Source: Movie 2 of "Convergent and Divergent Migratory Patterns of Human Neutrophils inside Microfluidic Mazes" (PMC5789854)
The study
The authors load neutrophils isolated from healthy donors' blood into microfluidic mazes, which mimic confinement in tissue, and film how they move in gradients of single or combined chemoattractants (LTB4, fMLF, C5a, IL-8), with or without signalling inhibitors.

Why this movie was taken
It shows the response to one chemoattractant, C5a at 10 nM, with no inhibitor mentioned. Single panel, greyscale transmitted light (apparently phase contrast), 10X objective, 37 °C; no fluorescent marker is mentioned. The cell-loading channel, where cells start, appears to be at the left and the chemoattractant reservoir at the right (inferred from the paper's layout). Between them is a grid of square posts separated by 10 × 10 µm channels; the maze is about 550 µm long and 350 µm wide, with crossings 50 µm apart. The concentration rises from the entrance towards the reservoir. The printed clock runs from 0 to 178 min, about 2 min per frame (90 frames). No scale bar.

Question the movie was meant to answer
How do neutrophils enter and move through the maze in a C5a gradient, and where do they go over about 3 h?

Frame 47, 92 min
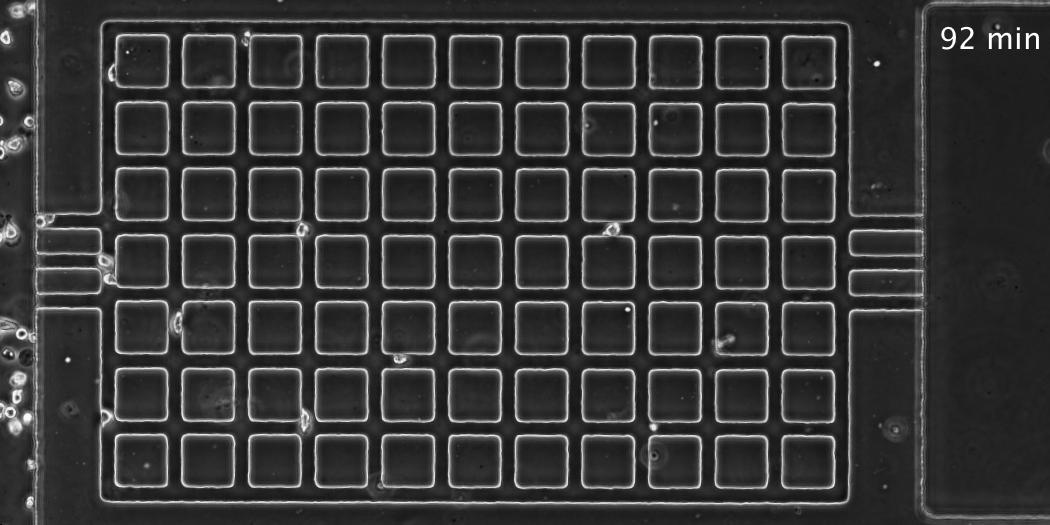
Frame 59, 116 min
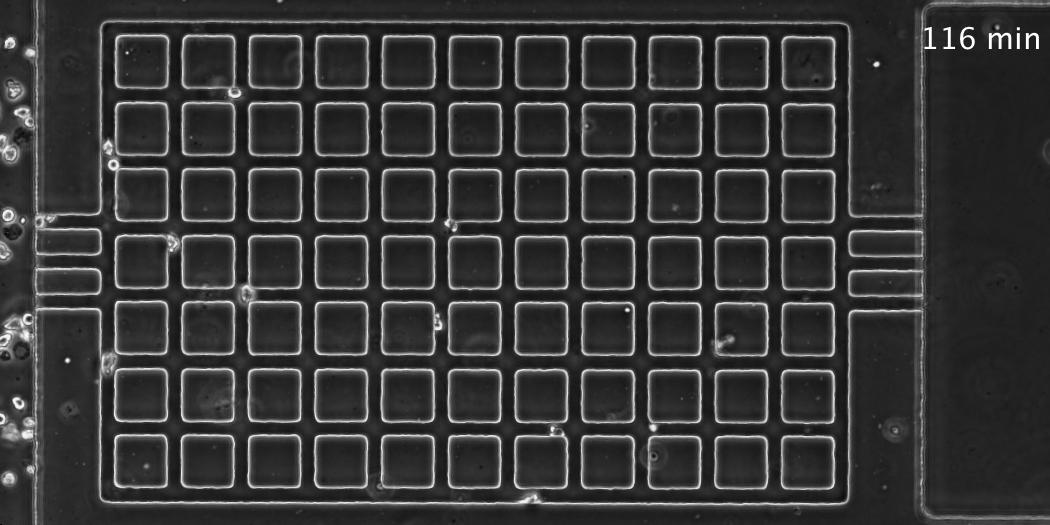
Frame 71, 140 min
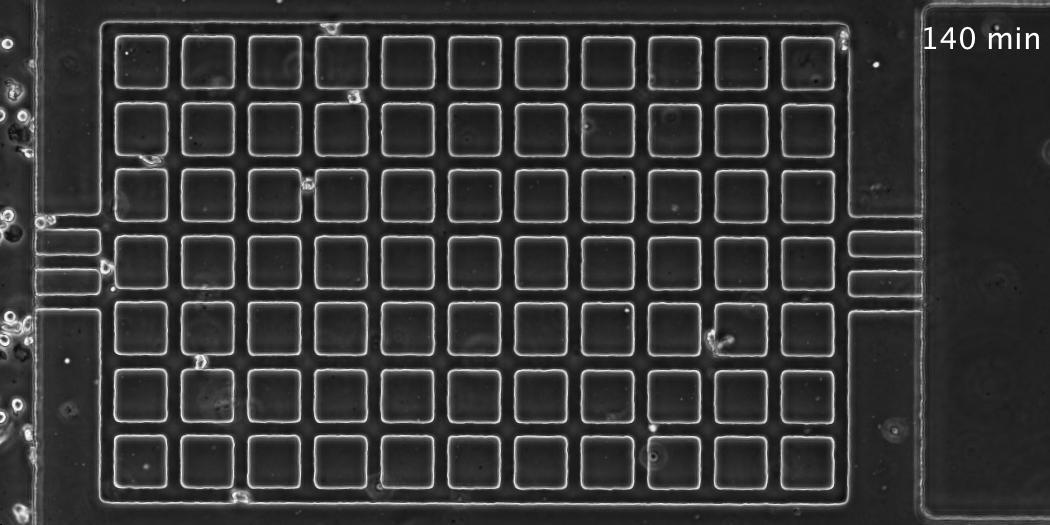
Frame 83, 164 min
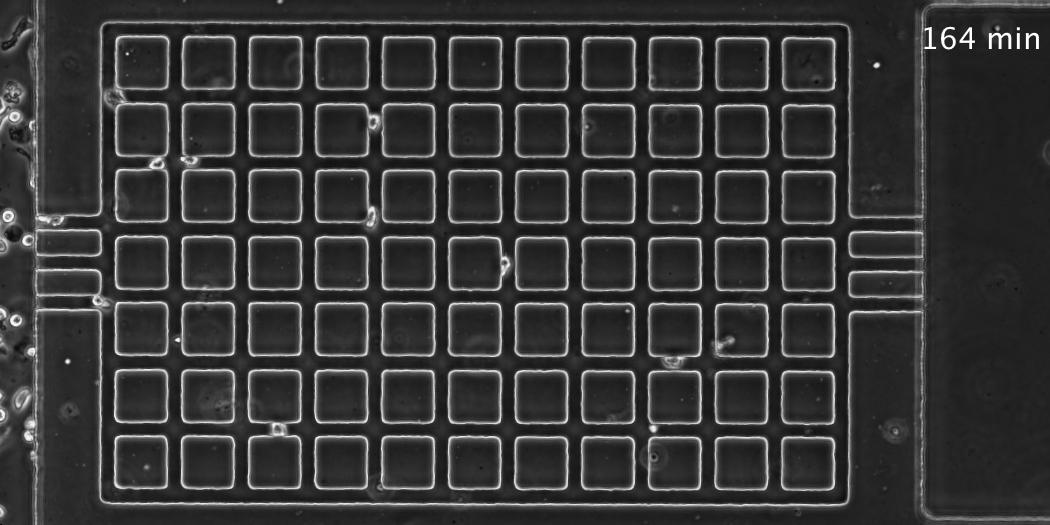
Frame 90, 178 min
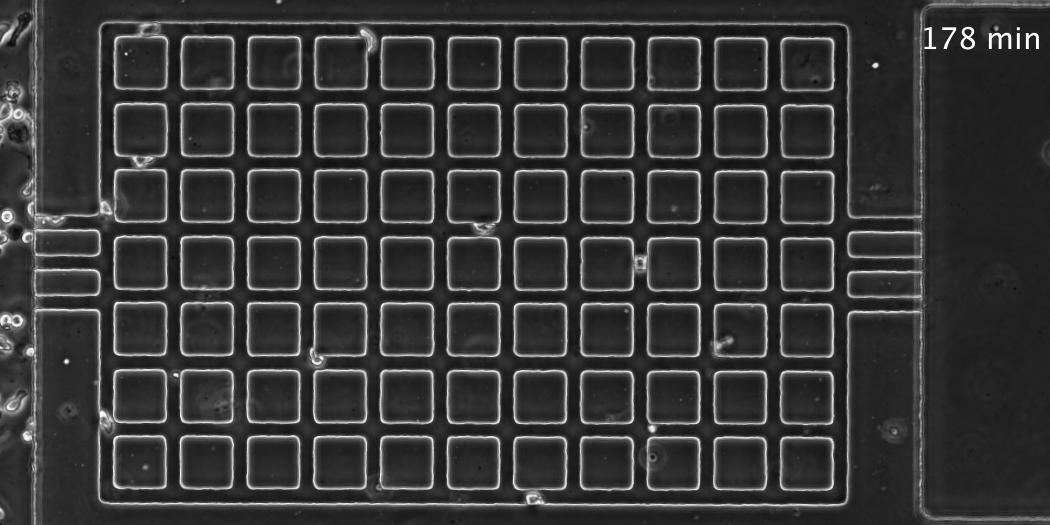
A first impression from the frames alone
Cells that come close to the C5a source turn and retreat at full speed. Seen: one cell passes the ninth column, then loses about 185 µm by 116 min. Another reaches the reservoir-side corner at 140 min and is back between the sixth and seventh columns by 164 min. Neither slows to a stop, so motility is intact while direction toward the source is lost. C5a is usually treated as an end-target attractant, so arrest or continued approach would be expected. Inference: C5aR1 saturation or desensitisation near the source, a true reversal of response, or plain persistence after a wall. The movie cannot separate these.

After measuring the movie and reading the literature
Immune cells wander back from C5a without slowing
Two white blood cells that came near the C5a source in a tiny maze turned round and walked back without slowing, but cells turned back at other depths too, which fits the paper's report that C5a makes cells roam with little sense of direction.

No movie gives uniform C5a or no C5a, so whether nearness to the source causes turning cannot be tested here. The two retreats themselves are real. One cell climbs from 197 to 449 µm, turns at an open crossing and loses 192 µm by 116 min. Another reaches the reservoir-side corner at 140 min and is 251 µm back at 164 min. Neither shows sustained slowing: 18 then 21 µm/min, and 22 then 21 µm/min. A third deep cell turned but stayed at 364-449 µm for 50 min. So 2 of 3 deep tracks retreated far.

Turning back is not special to the deep maze. Of 24 automatic reversals, 21 lie within the first 300 µm. The detector missed the corner turn; with it added, 3 events in 46 cell-minutes beyond 400 µm compare with 17 in 378 at 100-300 µm (p=0.47), too few to exclude a real difference. The corner turn is largely imposed by the walls.

Guidance is weak. At interior crossings C5a cells moved forward 48 times and back 43 (53%); LTB4 cells 85 and 47 (64%), so the count can see attraction. By frame steps up to 400 µm, however, C5a cells do favour forward, 111 to 73, against 316 to 95 in LTB4. C5a is better described as weakly directing than as giving no direction in this movie.

Some results count against simple roaming. In a walk fitted to this movie, 16% of walkers matching the leader and 1 of 11 matching the corner cell retreat as far; adding a forward bias lowers that to 5-7% and 0-3%. Position jitter probably makes the fit too conservative, but the retreats are not shown to be commonplace. Drift at 400-470 µm is -2.3 µm/min with an interval from -5.3 to 1.2. I put weakly biased roaming at 70%, loss of sensing near the source at 15%, a flattening gradient (Fig. 1D) at 8% and repulsion at 5%. Mechanism is untested.

The source paper already reports the behaviour: it names it divergent, cites this movie for it, draws C5a tracks that double back (Fig. 3C) and finds few cells in the reservoir (Fig. 2C; Fig. 8E). It cites an earlier paper on movement towards and away from C5a that I could not open. What remains is the unslowed speed of two cells and a depth count with low power. Long back-runs also appear in the two movies with LTB4 plus C5a (6 of 127, 2 of 30) and not in LTB4 alone (0 of 59), from automatic tracks that were not hand-checked.

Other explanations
1) Loss of sensing near the source (C5aR1 saturation or desensitisation): about 15%. For: weak forward bias before 400 µm, drift -2.3 [-5.3, 1.2] µm/min at 400-470 µm; 3 of 3 deep tracks turned; fewer cells migrate at 100 nM (Fig. 2C). Against: no detectable rise in reversal rate with depth (p=0.47, low power); the paper finds the pattern independent of dose. Not testable: receptor state.
2) Gradient flattening with time: about 8% as main cause. For: Fig. 1D, 10 kDa profile shallower at 3 h; both retreats start after 96 min. Against: automatic reversals from 28-64 min (frames 15-33).
3) Repulsion by high C5a: about 5%. For: the authors cite earlier migration away from C5a in straight channels; the fitted walk makes the retreats uncommon. Against: the third cell stayed at 364-449 µm for 50 min; long retreats also start at 199-298 µm.
4) Artefact or identity swap: about 2%; both cells were followed by eye.
Wall geometry explains much of the corner turn but not the leader's, made at an open crossing.

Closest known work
Nearest opened: PMC5789854 (source, read in full). Same movie and conclusion, undirected exploration in C5a with tracks that double back. Left as new: only unslowed speed in two deep retreats and a reversal count by depth, neither changing the conclusion.
PMC3413999 (passages opened): zebrafish neutrophils leave a wound by a process better described as zero-drift diffusion than directed repulsion; same logic, different setting.
PMC8653704 (passages opened): review of forward and reverse migration in microfluidics; lists chemo-repulsion in IL-8 gradients; no depth-dependent C5a reversal in the passages read.
PMC4155519 (not openable): known only through the source's citation, migration towards and away from C5a and IL-8.
PMC6258301 (not openable): title seen in part, 'arrest, oscillations, and retrotaxis'; contents unchecked.
PMC8595366 (abstract only): directional reversal of HL60 cells in channels limited by an insensitive rear; not C5a.

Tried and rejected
Reversal rate rising near the source: not detected, 3 events in 46 cell-min against 17 in 378, p=0.47, low power; one of the 3 was added by hand after the detector missed it. Drift reversal near the source: interval spans zero. Retreats too long for a random walk: not settled; the assumed model was lenient, the fitted one gives 16% and 1 of 11. First tracking pass contaminated by static debris; the filter added afterwards also drops parked cells. Movie 3 montage too small to confirm identities. Corrections to my first draft: the largest loss of the corner cell is at frame 82, not 81; early reversals are at 28-64 min, not 24-36.

